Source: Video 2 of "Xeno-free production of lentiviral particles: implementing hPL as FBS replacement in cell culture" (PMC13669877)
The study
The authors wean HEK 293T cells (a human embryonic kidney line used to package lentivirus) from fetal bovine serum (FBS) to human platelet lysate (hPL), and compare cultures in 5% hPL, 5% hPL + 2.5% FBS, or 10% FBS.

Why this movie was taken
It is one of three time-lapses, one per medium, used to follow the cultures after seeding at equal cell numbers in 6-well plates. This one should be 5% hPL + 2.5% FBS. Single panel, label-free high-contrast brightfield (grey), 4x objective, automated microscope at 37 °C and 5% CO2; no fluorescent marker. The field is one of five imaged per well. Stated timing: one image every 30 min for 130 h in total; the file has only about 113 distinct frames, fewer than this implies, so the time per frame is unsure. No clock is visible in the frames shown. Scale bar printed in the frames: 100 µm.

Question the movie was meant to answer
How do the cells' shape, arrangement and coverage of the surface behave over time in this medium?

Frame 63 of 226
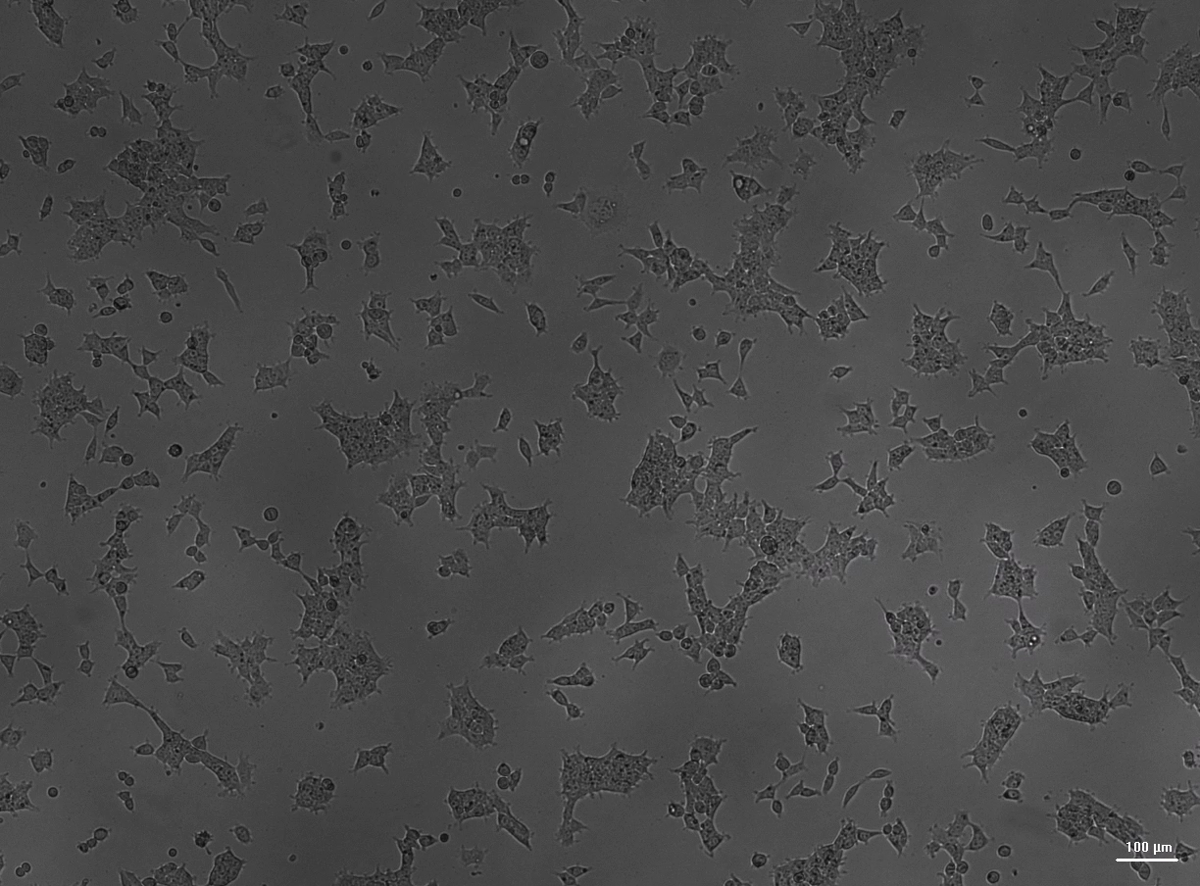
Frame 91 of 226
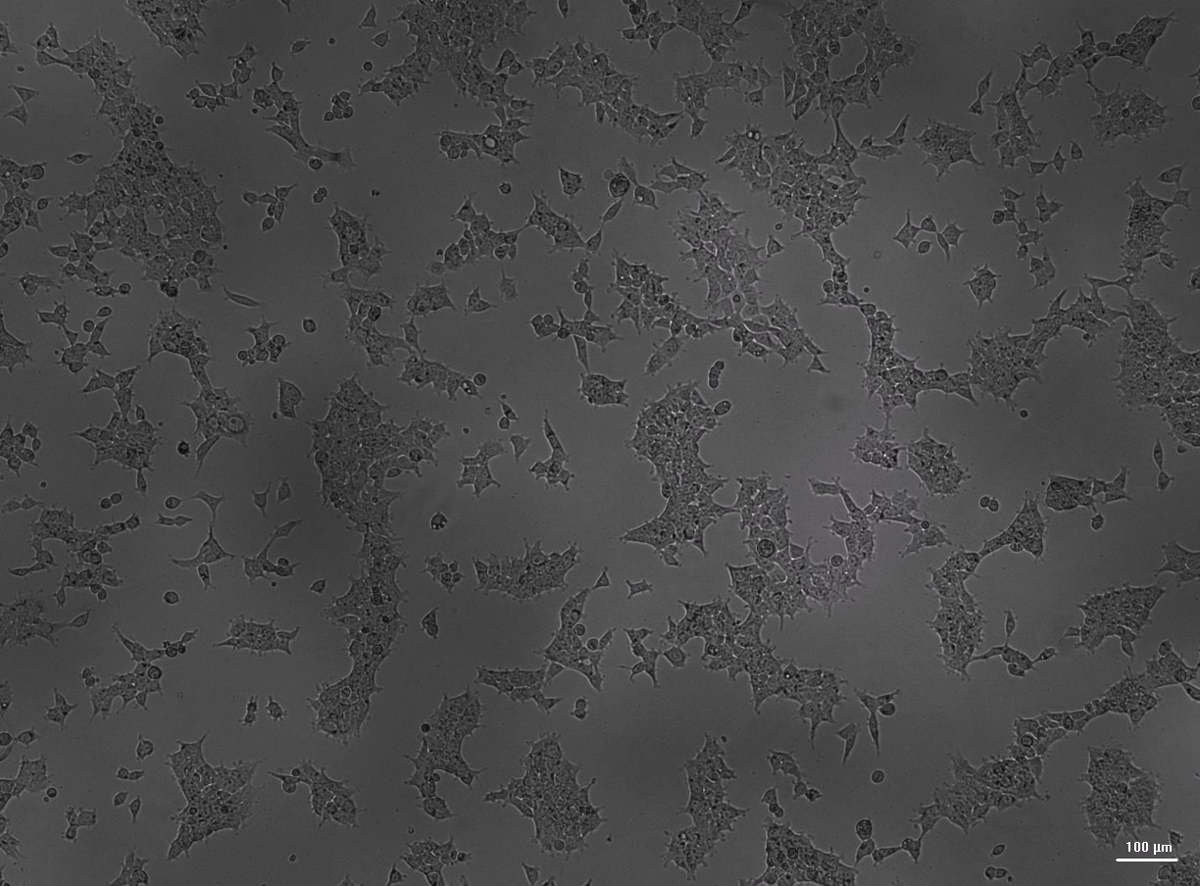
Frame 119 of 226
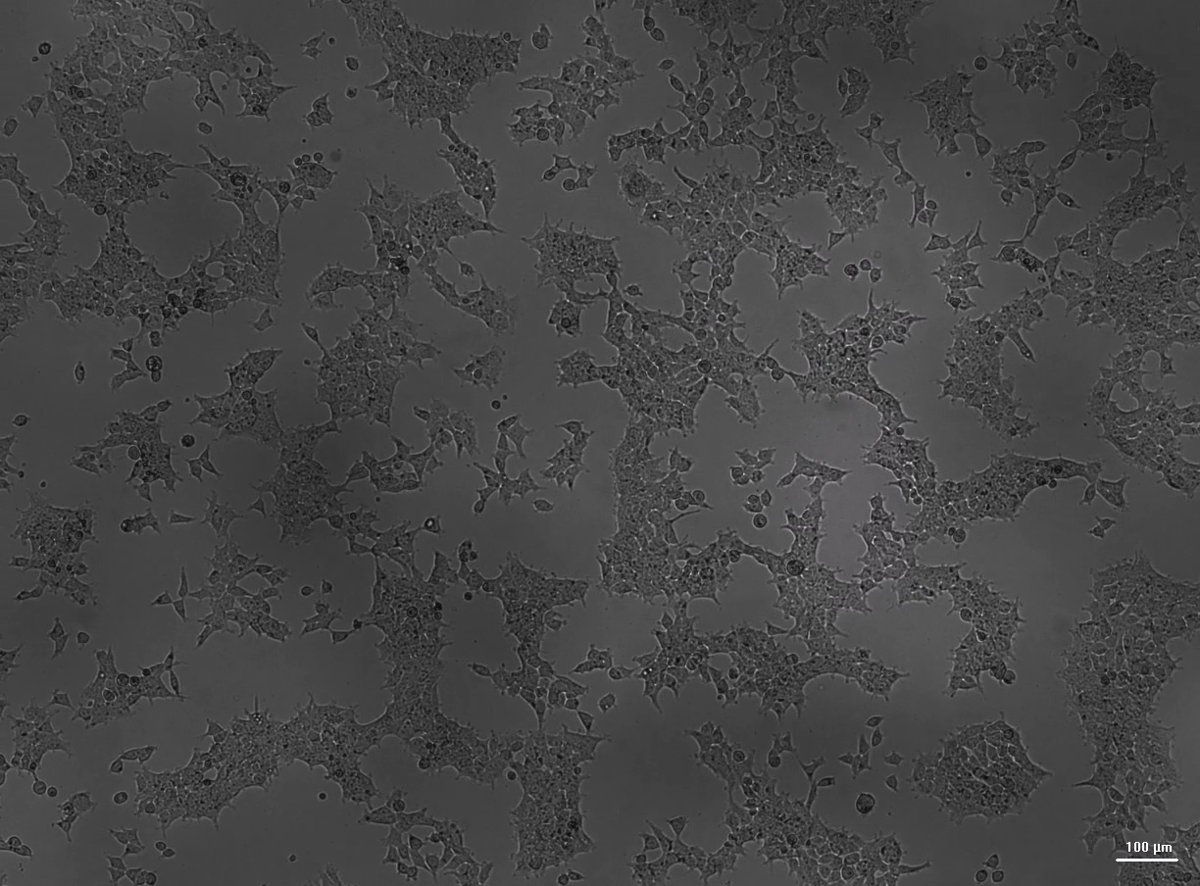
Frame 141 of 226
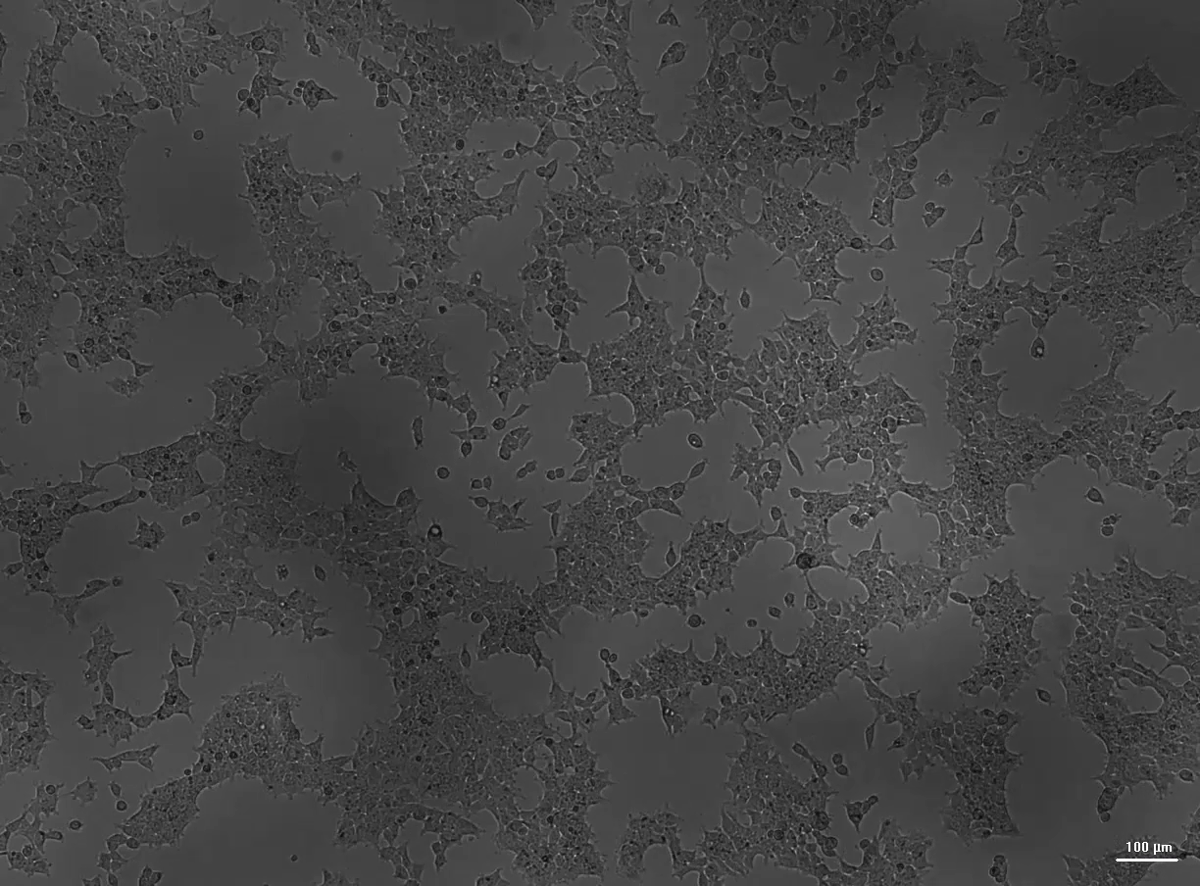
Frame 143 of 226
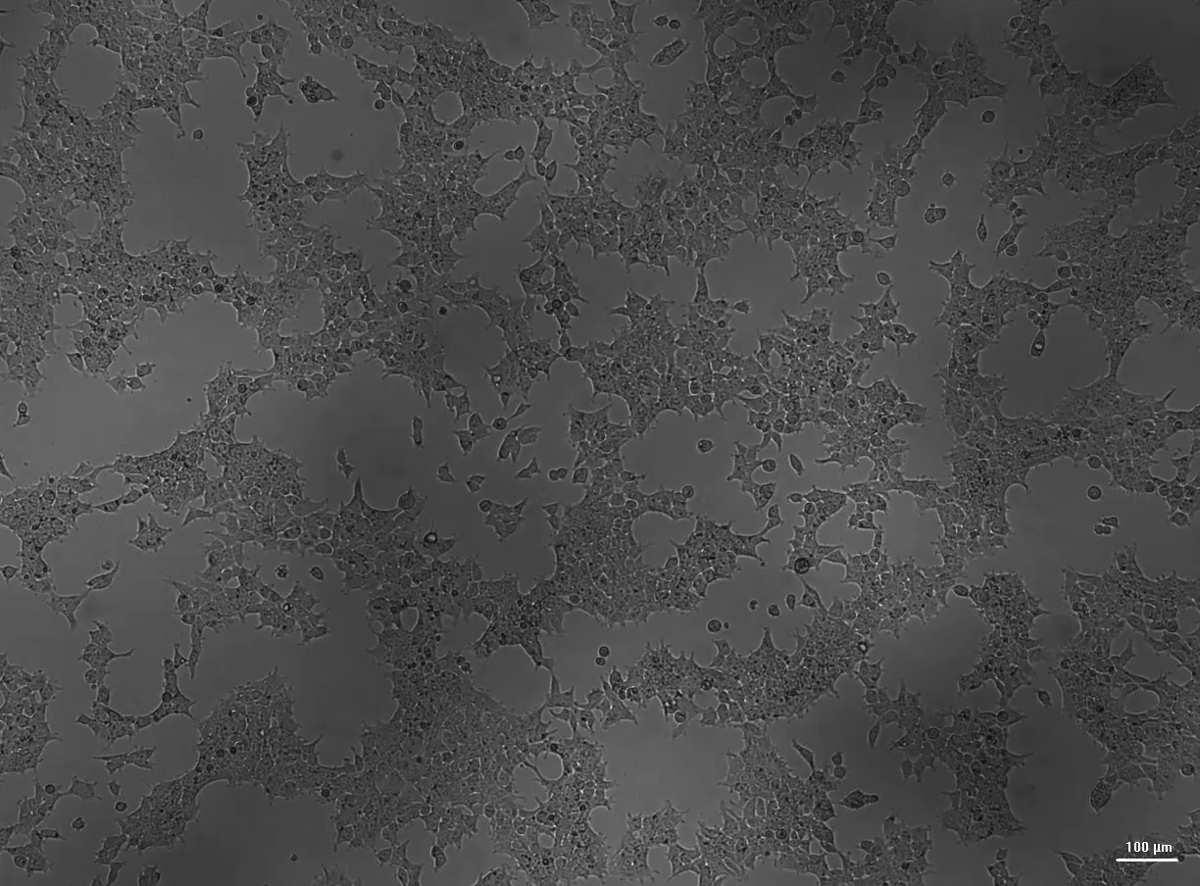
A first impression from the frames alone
A broad cell rounds for about nine images and respreads as one cell. The cell shows a prominent oval centre inside a flat body at 84–91, is then a smooth sphere about 35 µm across, and flattens again with no daughters seen. Ordinary divisions in this movie pass from round to pair in one or two images. Mitotic slippage or failed cytokinesis would leave a tetraploid or binucleate cell and might explain oversized cells in the line. The oval centre also allows a cell-in-cell structure, which the notes did not consider; temporary detachment is simpler.

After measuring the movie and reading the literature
An already-giant cell balls up, then flattens again
One cell that was already oversized when the movie began became a ball about 36 micrometres wide for nine images and then flattened again with no daughters seen; loosened grip on the dish is the likelier cause, but without a DNA label a failed division cannot be ruled out.

The cause of this event cannot be tested in an unlabelled 4x movie. What can be checked is its course, in one cell.

The first reader described a broad cell that rounds for about nine images and respreads as one. Such a cell exists (1 of 1 matched), but in a different place. The movie consists of duplicate frame pairs. In the distinct images, a cell in the upper centre is flat at 84-88, spherical in nine of nine images from 92 to 108, and flat again from 110-114 with no daughters seen. Its fitted diameter is about 34-37 µm at 94-108. The left-centre cell that best fits 'oval centre, edge of an island' divides: a dark clump at 96, a round body at 98, two nucleated cells by 102.

The nine-image cell was already outsized in the first frame and, once spread, had one large nucleus. Identity across the visible jump between frames 34 and 36 is inferred. This rounding therefore did not make the cell large, although it may have changed its ploidy.

Before rounding, granules and vacuoles gathered and the margin drew in over several images, with a bleb at 92. A pale nucleus-sized disc is visible at 90, and an inner disc to about 100. By eye there is no metaphase bar, while three other cells in the same display show bars or clumps. The ball shifted 20-26 µm per image for two images. I favour temporary retraction with partial detachment (about 0.5). Known interphase rounding in HeLa after loss of adhesion is the nearest opened result; what is left as new is one untreated giant HEK 293T cell.

Evidence against is real. The numerical bar test failed to separate this cell from a known division. The disc is unclear after about 102, and vacuoles hide the interior. The vacuoles are largely gone afterwards. Large polyploid cells elsewhere adhere strongly. Slippage stays at about 0.33; it is reported as spontaneous but rare in other lines. Long rounding is weak evidence, since two normal-sized cells stayed round for five or six images and then divided.

There is no confirmed repeat in two other movies. One giant cell in 5% hPL is round for eight images, then lobed and flat, fate unresolved. The search was not exhaustive.

The source text, captions and supplement read do not describe such events; figure images could not be opened. A histone label would settle the matter.

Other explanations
1. Mitotic slippage or endomitosis of an already polyploid giant cell, about 0.33. For: sharp sphere, nine images, one cell out, recovery, loss of a clear inner disc after about 102. Against: inner disc persists at first, no plate seen by eye, slow vacuolated retraction. Not excluded. As the origin of this cell's large size it is contradicted for this event, since the cell was giant at frame 1; an earlier slippage is untested.

2. Failed cytokinesis after a furrow, about 0.06. Against: no furrow in nine of nine round images. A furrow that regressed between two images cannot be excluded.

3. Cell-in-cell, about 0.05. For: double outline at 96-98. Against: the pale disc is present before rounding and no second cell is seen to enter or leave. A small neighbour overlapping at 94-102 explains part of the outline.

4. Identity swap, about 0.06. Against: tracked in every distinct image 84-116 with no other sphere of that size adjacent. Images are sparse. For the left-centre cell the reader's account is wrong, because it divides.

5. Stress, medium or light as trigger of the retraction: compatible with the main reading, untested.

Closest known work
NEAREST OPENED: PMC10165398 (passages). Interphase HeLa cells round actively after partial loss of adhesion, resembling mitotic rounding, and can respread. Same: rounding without division, then respreading. Differs: enzyme-induced, labelled HeLa cells. Left as new: only that one untreated giant HEK 293T cell appears to do something similar on its own.

PMC6721694 (opened in passages): says spontaneous mitotic slippage is real but rare; control mitoses divide normally in 98-99%. Same: live tracking of cells leaving mitosis undivided (the rival). Differs: MGC-803 and MCF-7 cells, heat stress.

PMC13672370 (opened in passages): mitotic slippage gives tetraploid cells with deformed nuclei, seen with H2B. Lists HEK293T among its lines. Differs: induced, labelled.

PMC10614354 (opened in passages): large polyploid NIH/3T3-derived cells adhere strongly, and some vacuolate and detach in degeneration. Same: vacuoles and retraction. Differs: degeneration there, respreading here; the strong adhesion of large cells counts against easy detachment.

PMC10380821 (not opened, abstract): tumour-derived lines typically contain giant polyploid subpopulations.

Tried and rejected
- Left-centre cell A as the event: it divides.
- Cell at (275,353): large and round at 98-102, flat within about three images; too short.
- Interior dark-mass elongation as a bar test: G 1.1-2.2, candidate A 1.4-1.7. It does not separate a known division from G, so the absence of a bar rests on the eye.
- Footprint by local standard deviation: failed, merged with neighbours; the flat width is a by-eye estimate.
- First sphere linking was dominated by the scale bar; repeated with it masked.
- Automatic timing of ordinary round phases mostly picked up non-mitotic edges; no median duration is claimed.
- Cross-movie rates: detector yield depends on contrast.
- Fate after about 144 and the number of nuclei after respreading: not resolvable.

